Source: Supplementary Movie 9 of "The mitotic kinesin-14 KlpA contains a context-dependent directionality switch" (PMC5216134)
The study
The authors purify KlpA, a mitotic kinesin-14 motor protein from the fungus Aspergillus nidulans, and use TIRF microscopy to film how it behaves on microtubules in different in vitro arrangements. There are no cells in the movie.

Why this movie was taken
It is a microtubule-sliding assay with full-length GFP-KlpA and ATP. Track microtubules (blue, HiLyte 647) are fixed to the coverslip and bound with GFP-KlpA (green); cargo microtubules (red, TMR) are then added and can pair with a track. Both kinds have a dim minus end and a bright plus end. Here the pair is antiparallel. Panels from top to bottom: track (one snapshot repeated, so it cannot change); GFP-KlpA; cargo; overlay of GFP-KlpA and cargo. The white arrowhead marks the plus end of the track microtubule analysed. One frame per second; the printed clock runs from 0 to 57 s. Scale bar 5 µm.

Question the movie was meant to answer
How does GFP-KlpA behave on the same track microtubule inside and outside the overlap with the cargo, and does the cargo change position relative to the track?

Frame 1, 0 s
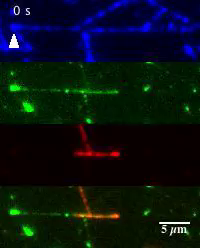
GFP-KlpA, a dimeric kinesin-14, is bound to a fixed track microtubule and fills the antiparallel overlap where it can crosslink that track to a cargo microtubule. Kinesin-14s have ATP-driven motor heads and a separate microtubule-binding tail, so one molecule can hold one filament and step along another. Most studied family members walk toward minus ends; in spindles, their crosslinking and sliding help balance outward-pushing kinesin-5 motors.

The geometry makes direction readable. The track's plus end is at the arrowhead, whereas the cargo's bright plus end points away from it. Net minus-end-directed stepping on the track should carry the cargo away from the arrowhead, plus end leading; plus-end-directed stepping should do the opposite.

At 0 s, KlpA is concentrated at the track's plus end, thin along the bare lattice and denser along the roughly 7 µm cargo. The plus-end pool suggests that KlpA travelled there on the single microtubule before filming, although preferential end binding could look the same. The overlap enrichment fits motors engaging two lattices, or simply more binding sites. A second cargo microtubule joins at an angle and might hinder movement. One frame cannot show stepping or sliding; the next frames must test both.

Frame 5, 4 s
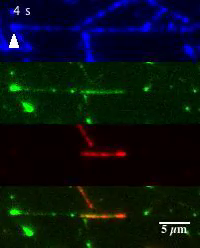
KlpA is now sliding the antiparallel cargo toward the track's minus end. Over 4 s the cargo moves about 1 µm away from the arrowhead (roughly 0.25 µm/s), bright plus end leading and length unchanged, so it is being transported rather than growing or shrinking. The GFP-KlpA-rich zone advances with it. This is the direction expected if heads step toward the minus end of one microtubule while tails hold the other. In an antiparallel pair, motors in either orientation drive the same relative movement, so their efforts add.

Outside the overlap, KlpA moves both ways. A faint punctum on the bare track shifts about 0.8 µm toward the plus-end pool, the first hint that single-microtubule KlpA feeds that pool. A brighter KlpA spot just behind the cargo moves the other way, at a pace similar to the cargo's. No cargo tubulin is detectable under it, so it may be stepping along the track rather than riding, but co-movement alone cannot separate these.

The second cargo microtubule swings and separates by about 3 s. Sliding began while the two still touched, so that contact did not block it.

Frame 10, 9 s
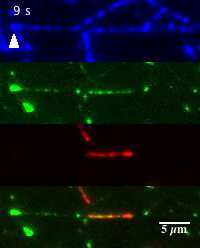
KlpA keeps driving the antiparallel cargo toward the track's minus end at a nearly constant speed. The cargo advances about another 1.1 µm in 5 s, roughly 0.22 µm/s, plus end leading, with no reversal. This persistence favours directed motor work over diffusion of a passively crosslinked filament, with many motors probably sharing the load so that individual detachments do not interrupt movement.

The dense KlpA zone shifts with the cargo, leaving little enrichment on the track it vacates. KlpA therefore concentrates where two lattices are available. Carriage by the cargo, minus-end stepping on the track or rapid exchange could each maintain this.

On the bare track, KlpA goes the opposite way. The faint punctum lingers until about 7 s, then part of its signal runs on about 1.1 µm toward the plus-end pool by 9 s. KlpA on one lattice therefore moves against the cargo on the same track. The bright trailing spot is the exception, still following the cargo at nearly its pace. The second cargo's free tip draws farther away, perhaps pulled by KlpA on another track, while the paired cargo's speed hardly changes.

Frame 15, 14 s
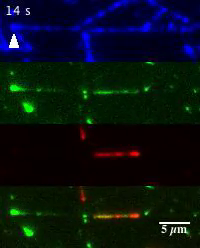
KlpA continues to haul the antiparallel cargo toward the track's minus end without slowing. Both cargo ends advance about 1.1 µm in 5 s (roughly 0.23 µm/s), so the filament is still transported whole. A speed this steady since the start suggests that sliding is limited by the motors' stepping rate, with little drag from the cargo.

The KlpA band travels with the cargo, denser in its trailing half. That could reflect a bias toward the cargo's minus end or uneven binding. The separate trailing spot also advances about 1 µm and reaches a stationary KlpA spot where another track meets this one. Its gap from the cargo has crept up from about 1.3 to 1.6 µm, so it keeps slightly slower time of its own, and no filament is visible between them.

On the bare track, the faint punctum continues about 1.1 µm toward the plus-end pool by 12 s, then stops about 4 µm short of it. In all it has covered roughly 3 µm in 12 s, about 0.23 µm/s, while the cargo slid the opposite way at a similar speed. This is direct, if single, evidence of plus-end-directed KlpA movement outside the overlap and gives the pool a plausible source. The stop may be a pause or a sticking site.

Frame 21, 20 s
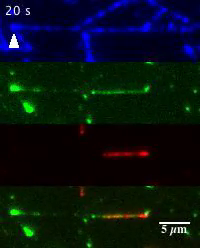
KlpA carries the cargo about 1.5 µm farther toward the track's minus end in 6 s (roughly 0.25 µm/s), so sliding stays directed and steady. By 18 to 20 s, the cargo's leading plus end reaches the KlpA spot at a junction where another track microtubule meets this one. That spot stays in place and the cargo does not clearly slow, so neither KlpA there nor the junction acts as an immediate barrier. The joining track is brightly labelled at this point, so the spot is probably a KlpA pool at that track's own plus end, like the one at the arrowhead.

The trailing KlpA spot advances about 1.4 µm past the other track crossing, leaving the stationary spot behind. Faint KlpA signal now joins it to the cargo, but no cargo tubulin is detectable there, so this signal is more likely KlpA on the track than a hidden end of the cargo.

Outside the overlap, the plus-end pool persists. The punctum that had been travelling toward it holds still about 4 µm short of it throughout these 6 s. Plus-end-directed movement of KlpA on the single lattice is therefore interrupted by long pauses.

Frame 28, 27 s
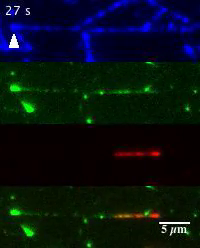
KlpA drives the antiparallel cargo's leading plus end past the track junction, still without slowing. Both cargo ends advance about 1.8 µm in 7 s (roughly 0.26 µm/s), and the leading end now lies nearly 2 µm beyond the junction. Track label continues in the same line past that point, and the cargo stays straight along it. The leading end is therefore probably still paired with a lattice, either this track's dim minus-end part or another track in line, rather than hanging free.

KlpA is sparse on the part beyond the junction but dense on the part behind it. The lattice ahead carried almost no KlpA before the cargo arrived, so fewer motors may be available there; weaker pairing would look the same. The junction spot stays behind as the cargo passes, consistent with KlpA on fixed tracks.

The trailing KlpA spot moves only about 1.3 µm, so its gap from the visible cargo widens from about 1.7 to 2.1 µm. It is not rigidly tied to the cargo and is probably moving along the track itself.

The plus-end pool persists, but the paused punctum near it starts moving at about 23 s and goes about 1.3 µm toward the minus end. KlpA on the bare lattice is thus not strictly plus-end-directed.

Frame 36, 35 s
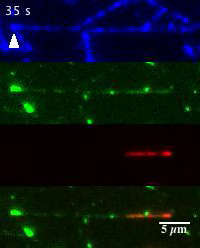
KlpA still drives the antiparallel cargo onward past the junction without slowing. Both cargo ends advance about 1.9 µm in 8 s (roughly 0.24 µm/s), and the leading plus end is now about 3.6 µm beyond the junction. The cargo remains straight and on line, as it would if motors also hold it to the lattice ahead.

KlpA is thinning along the cargo segment behind the junction, by roughly a quarter, while it becomes detectable along the segment beyond, almost to the tip. Fixed KlpA spots nearby hardly dim, so bleaching is not the main cause; detachment from the moving pair is more likely. Fewer motors at unchanged speed suggest that motor number does not limit sliding. Likewise, the related kinesin-14 Ncd slides microtubules at a speed independent of overlap length (PMC5992172).

The trailing spot advances only about 1.7 µm, lagging slightly further behind, so it is not rigidly attached to the cargo. On the bare track, the faint punctum travels about another 2 µm toward the minus end, at a speed like the cargo's but several micrometres behind it. Both show minus-end-directed KlpA movement where no cargo is visible. The track's plus-end pool persists.

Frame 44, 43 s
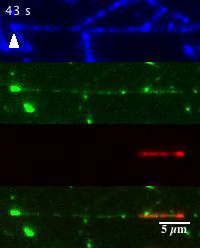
KlpA is still sliding the antiparallel cargo at full speed, although most of it has crossed the junction. Both cargo ends advance about 2 µm in 8 s (roughly 0.25 µm/s), leaving about 1.5 µm of cargo behind the junction and about 5.6 µm beyond. A filament held only by its last 1.5 µm should be free to swivel, yet this one stays straight on the line of the track label. KlpA along the lattice beyond the junction therefore probably shares the work. If that lattice is a separate microtubule, the unchanged direction means it has the same polarity.

KlpA runs along most of the segment beyond the junction, while the segment behind it is no longer clearly richer. The KlpA-rich trailing part of the cargo has simply been carried across, so this pattern does not require stepping toward the cargo's plus end.

The trailing spot advances about 1.9 µm, almost matching the cargo again. Similar speeds suggest that it is powered by the same minus-end-directed stepping, though it could be loosely coupled to the cargo. The faint punctum on the bare track moves on toward the minus end and is lost at about 41 s. The track's plus-end pool persists far from the cargo, so the overlap is not needed to retain it there.

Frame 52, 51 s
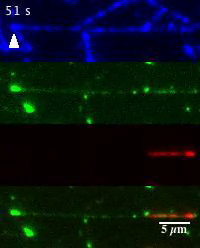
KlpA-driven sliding continues until about 50 s, then stops as the cargo's leading plus end meets a fixed KlpA spot. The cargo first advances about 1.7 µm in 7 s (roughly 0.25 µm/s), then does not move from 50 to 51 s. Its dim minus end is now about level with the junction. Steady speed with nearly the whole cargo past the junction shows that KlpA on the lattice ahead can sustain sliding, so any contribution from the part behind is no longer needed.

The trailing KlpA spot advances about 1.8 µm and does not stop with the cargo. It is still roughly 2.3 µm behind, with no filament visible between them.

KlpA remains along much of the cargo without building up at its plus end; the spot near that tip was already there. In an antiparallel overlap, motors stepping toward either minus end would not be expected to collect at the cargo's plus end.

On the bare track, faint KlpA signal drifts about 1.4 µm toward the plus-end pool between 43 and 51 s (roughly 0.2 µm/s). It is dim and spread out, but repeats the plus-end-directed movement seen early on, again while the cargo goes the other way.

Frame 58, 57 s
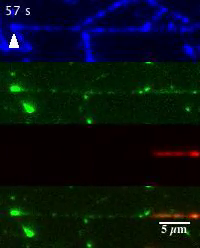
KlpA-driven transport stays stalled until about 54 s, then resumes at its earlier speed. The cargo creeps forward by no more than about 0.1 to 0.2 µm from 51 to 54 s, then moves about 0.7 µm in the last 3 s (roughly 0.24 µm/s), its dim minus end finishing about 1 µm past the junction. During the stall its plus end sits against a fixed KlpA spot on the line ahead, and movement resumes as the tip passes onto it. A temporary block by KlpA held there, perhaps at a track end, fits this best. A handover between lattices at the junction could also cause it, because the dim end clears the junction at the same time.

The trailing KlpA spot keeps moving about 0.6 µm while the cargo stalls, narrowing their gap, then slows near the junction spot. It was therefore not being towed and probably moves along the track itself, perhaps as a cluster of motors; clusters of the human kinesin-14 HSET are processive toward minus ends (PMC6037785).

Overall, KlpA accompanies roughly 13 µm of minus-end-directed sliding. On the same bare track, puncta moved toward the plus end at 0 to 12 s and 43 to 51 s, although one faint punctum and the trailing spot moved toward the minus end. This supports context-dependent directionality as a preference, not a strict rule.

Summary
KlpA, a kinesin-14 dimer, can crosslink two microtubules because its motor heads and its tail each bind a lattice. In this antiparallel pair, the bridging motors move the cargo toward the track's minus end. At 0 s, KlpA fills the roughly 7 µm overlap, is sparse on the bare track and forms a dense pool at the track's plus end. From 0 to 50 s, the cargo slides away from that end at about 0.24 µm/s, plus end leading and length unchanged, so it is transported rather than remodelled. The KlpA-rich zone moves with it and thins after about 30 s. The cargo's leading end crosses a track junction at about 20 s without slowing; track label continues in line beyond, so the cargo probably stays paired. It stalls from 50 to 54 s, when its plus end meets a fixed KlpA spot, then advances again. Total travel is about 13 µm. On the bare track behind it, a KlpA punctum moves about 3 µm toward the plus end in the first 12 s, and the plus-end pool persists throughout.

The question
This movie largely answers the question. The cargo changes position relative to the track: between 0, 9, 27 and 43 s it moves steadily toward the track's minus end, as expected if KlpA acts as a minus-end-directed motor within the antiparallel overlap. KlpA there shifts collectively with the cargo, but no single motor is resolved. Outside the overlap, on the same track, KlpA moves toward the plus end: one punctum does so at 0 to 12 s (about 0.23 µm/s, then a pause), and fainter signal drifts the same way at 43 to 51 s. With the lasting plus-end pool, this fits the plus-end-directed motility reported for KlpA on single microtubules (PMC11055046). The contrast is a preference only, because one faint punctum (23 to 41 s) and the bright trailing spot move toward the minus end. The pool was present from the start and does not visibly grow, so its origin was not filmed.

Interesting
1. A KlpA spot behind the cargo travels about 12 µm toward the track's minus end at a steady 0.21 µm/s. No cargo tubulin is detectable under it, its gap from the cargo varies between about 1.3 and 2.8 µm, and it keeps moving while the cargo stalls. It is probably a motor cluster stepping on the track, though a very short or unlabelled filament is not excluded. I am confident of the motion and of its independence, less so of its cause. Intensity-based motor counting and brighter tubulin labelling would test this.

2. Sliding speed holds while KlpA along the cargo falls by roughly half by 40 to 50 s, far more than fixed KlpA spots dim. Stepping rate, rather than motor number, probably sets the speed. It is close to the 0.31 µm/s reported for microtubules gliding on KlpA (PMC11055046), whereas the kinesin-14 Ncd drops from about 0.27 µm/s in gliding, with fixed motors, to 0.06 µm/s in sliding because its tails slip (PMC5992172). KlpA's tail may grip better. My confidence is moderate; varied KlpA concentrations and force measurements would test it.

3. The stall coincides both with the plus end meeting a fixed KlpA spot and with the dim end clearing the junction. A KlpA roadblock seems likelier, but my confidence is low. Isolated tracks without junctions, with and without a KlpA pool ahead, would separate the two.

